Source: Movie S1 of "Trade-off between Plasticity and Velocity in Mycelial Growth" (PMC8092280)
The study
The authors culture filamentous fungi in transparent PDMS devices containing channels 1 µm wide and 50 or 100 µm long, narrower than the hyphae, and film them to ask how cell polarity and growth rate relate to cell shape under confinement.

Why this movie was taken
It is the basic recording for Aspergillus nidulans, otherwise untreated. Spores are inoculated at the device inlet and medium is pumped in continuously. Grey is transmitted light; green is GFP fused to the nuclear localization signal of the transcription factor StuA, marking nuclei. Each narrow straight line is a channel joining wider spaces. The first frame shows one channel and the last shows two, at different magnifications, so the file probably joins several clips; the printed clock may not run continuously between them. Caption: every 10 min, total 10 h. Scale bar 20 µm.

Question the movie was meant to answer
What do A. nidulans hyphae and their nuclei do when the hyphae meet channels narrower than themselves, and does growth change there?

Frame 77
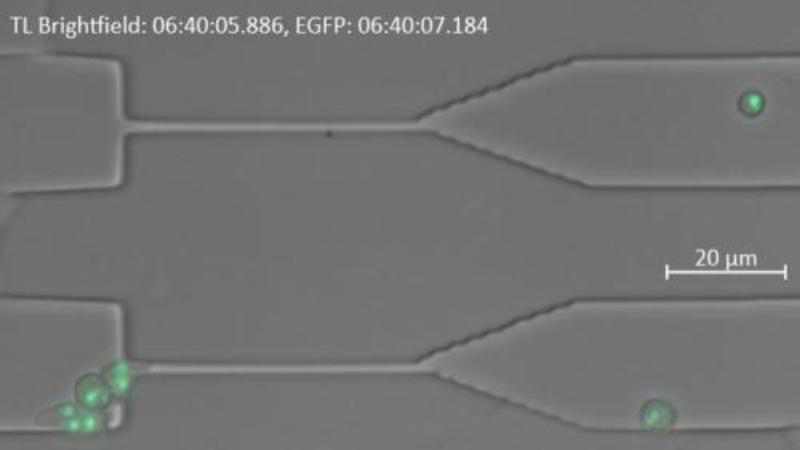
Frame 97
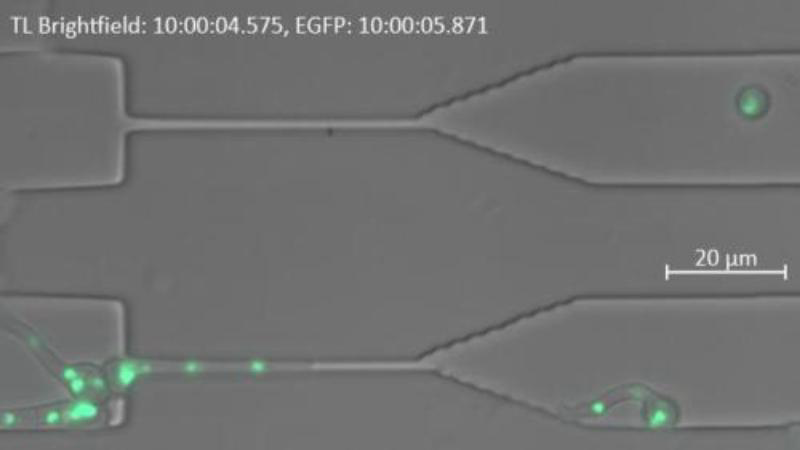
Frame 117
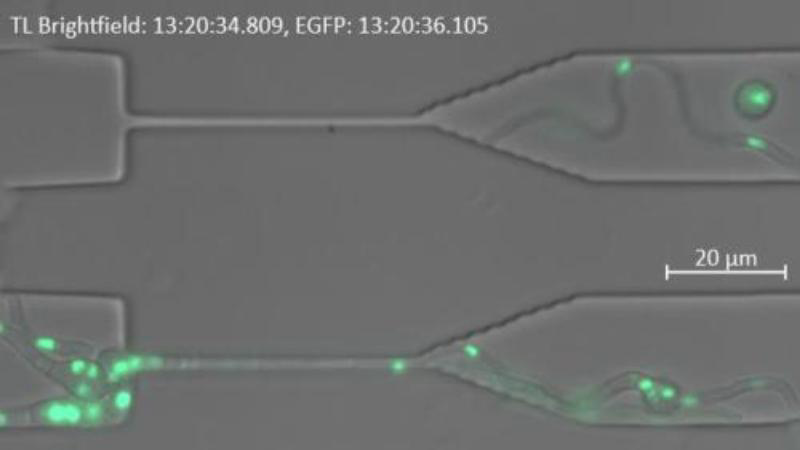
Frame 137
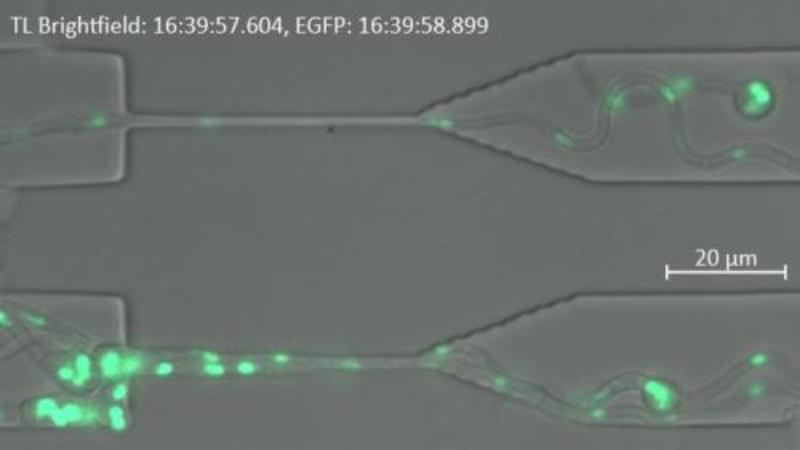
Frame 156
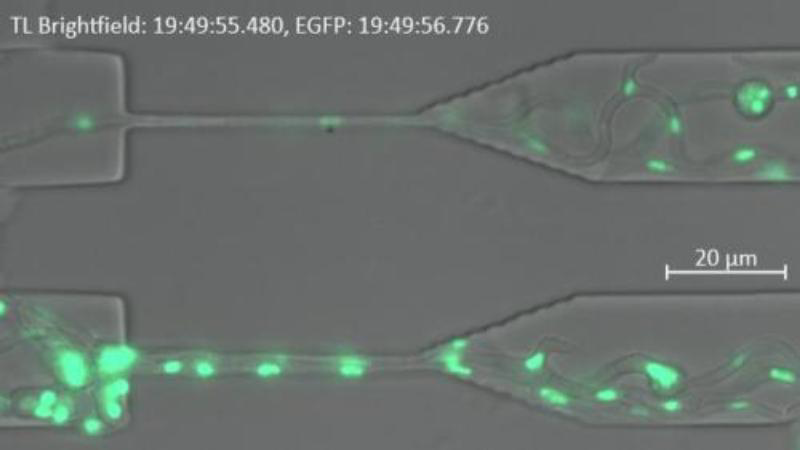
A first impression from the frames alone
The channel itself widens progressively as further cytoplasm invades. Seen: from about 14:30 the filled passage broadens at the cluster end, with bright nuclei in a visibly wider lane; the broad stretch reaches about 25 µm by 16:40 and nearly 40 µm by 18:20–19:50. The upper channel shows no similar widening. Inference: hyphae growing together generate enough sideways force to deform PDMS or lift its bond. This means later transits are no longer a 1 µm test, so growth rates measured in reused channels may underestimate confinement.

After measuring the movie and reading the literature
A further hypha prises a narrow channel apart
In one filmed channel that already held fungal threads, another thread pushing in from one end was accompanied by a visible widening of the soft plastic channel that spread along it; channel widening by a different fungus has since been reported in an adapted version of this device.

What could not be tested comes first: no optical sections, wall dye, stiffer channels or turgor change are available, so the cause of the widening is inferred, and it is measured in one channel only.

In the second clip of Movie S1 a germling from the spore cluster fills the lower channel from the left. Beyond the mouth, the distance between the outer dark wall fringes rises only from 15.9 to about 18 px (0.3 µm), which may be partly optical; the first few µm at the mouth already reach 21-22 px with one hypha. From about frame 122 the mouth end opens. By frames 128-132 the stretch 5-12 µm in reads 27.5 px, 1.6 µm more than before. The widening moves on: mid channel by frames 134-138 and the far end by about 146-150, where it is smaller. Both fringes move outwards. The upper channel, through which a hypha also passes, stays at 16.9-17.1 px near its mouth and, if anything, narrows by about 1 px further along. One of two channels therefore widens, and the observation is real.

Fig. S1B shows this channel and marks the tips. A first hypha comes from the left, a second from the right, and a third tip sits at the step in width at 16 h, reaching the right chamber by 19 h. The widening front coincides with this last tip. The likely second hypha's nuclei cross leftwards in frames 116-124 with little widening. So of about three entries, one is followed by major widening; extra hyphae do not each widen the channel. Two lanes of nuclei and a boundary between cells appear in the wide stretch.

The best reading is that a further hypha wedged itself beside the occupants and pushed the silicone aside. Partial lifting from the glass may contribute: Movie S8 shows lens-shaped outlines beside a multi-hypha channel, and some fungi break this bond. Of five other movies opened, none gives a measured repeat; S2 is suggestive by eye, but its widths overlap those of the empty channel at other focus.

The reader's claim about biased growth rates is untested; the displayed kymographs follow one hypha in a channel.

The paper states and pictures two or three hyphae per channel, without comment on the wall. A 2025 paper with an adapted device notes visible channel widening by F. oxysporum and attributes it to turgor (PMC12345142). N. crassa was earlier seen to deform silicone slightly (PMC6613077). The phenomenon is known; only the tracked front in this one channel is additional, and mainly of technical interest.

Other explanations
1) PDMS-glass bond opens at the edge and the hypha grows partly under the wall (about 30%, may coexist). For: S8 lens-shaped outlines; some fungi break this bond (PMC8163874). Against: no stationary original wall edge clearly remains in frames 128-156, though the compressed video could hide one. 2) Hyphae stacked above/below the plane with walls unmoved (about 10%): both dark fringes moved outward, but the outer dark line could be a hyphal edge rather than the wall; needs sections. 3) Refractive-index change: may explain the ~2 px first-hypha change, not the later +9.5 px. 4) Drift, focus, GFP bloom, compression (<3%): control flat within about 1 px. 5) An occupying hypha swelling radially with no newcomer (<10%): Fig. S1B tips and the two nuclear lanes argue against it.

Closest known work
Nearest, opened (passages): PMC12345142, Fusarium oxysporum in microchannels adapted from the source device; multiple hyphae occasionally share a channel, and 'We further noted a visible widening of the microchannels as the wild-type hyphae extended through the channel space', attributed to high turgor and discussed against PDMS stiffness. Same: phenomenon, device type, explanation. Different: species; passages read do not tie widening to later entrants or track its front. PMC6613077 (opened): N. crassa slightly deforms elastic PDMS on collision. PMC8163874 (opened): hyphae break the PDMS-glass bond or push through PDMS. PMC5158026 (abstract): pollen-tube mechanics on chip. PMC8262946 (commentary on source, abstract). Left as new: only a tracked widening front in one A. nidulans channel.

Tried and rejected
Drift/focus/bleaching (upper-channel control); GFP bloom (red-channel fringes); first profiles placed too low in the image missed the channel; S7 swellings not counted, focus-confounded; S2 measurement not above focus variation, and its x=550 window contaminated by debris shadow. My earlier wording that the second hypha did the widening was dropped after rereading Fig. S1B arrows against the width series. Speed of successive hyphae was not measured.

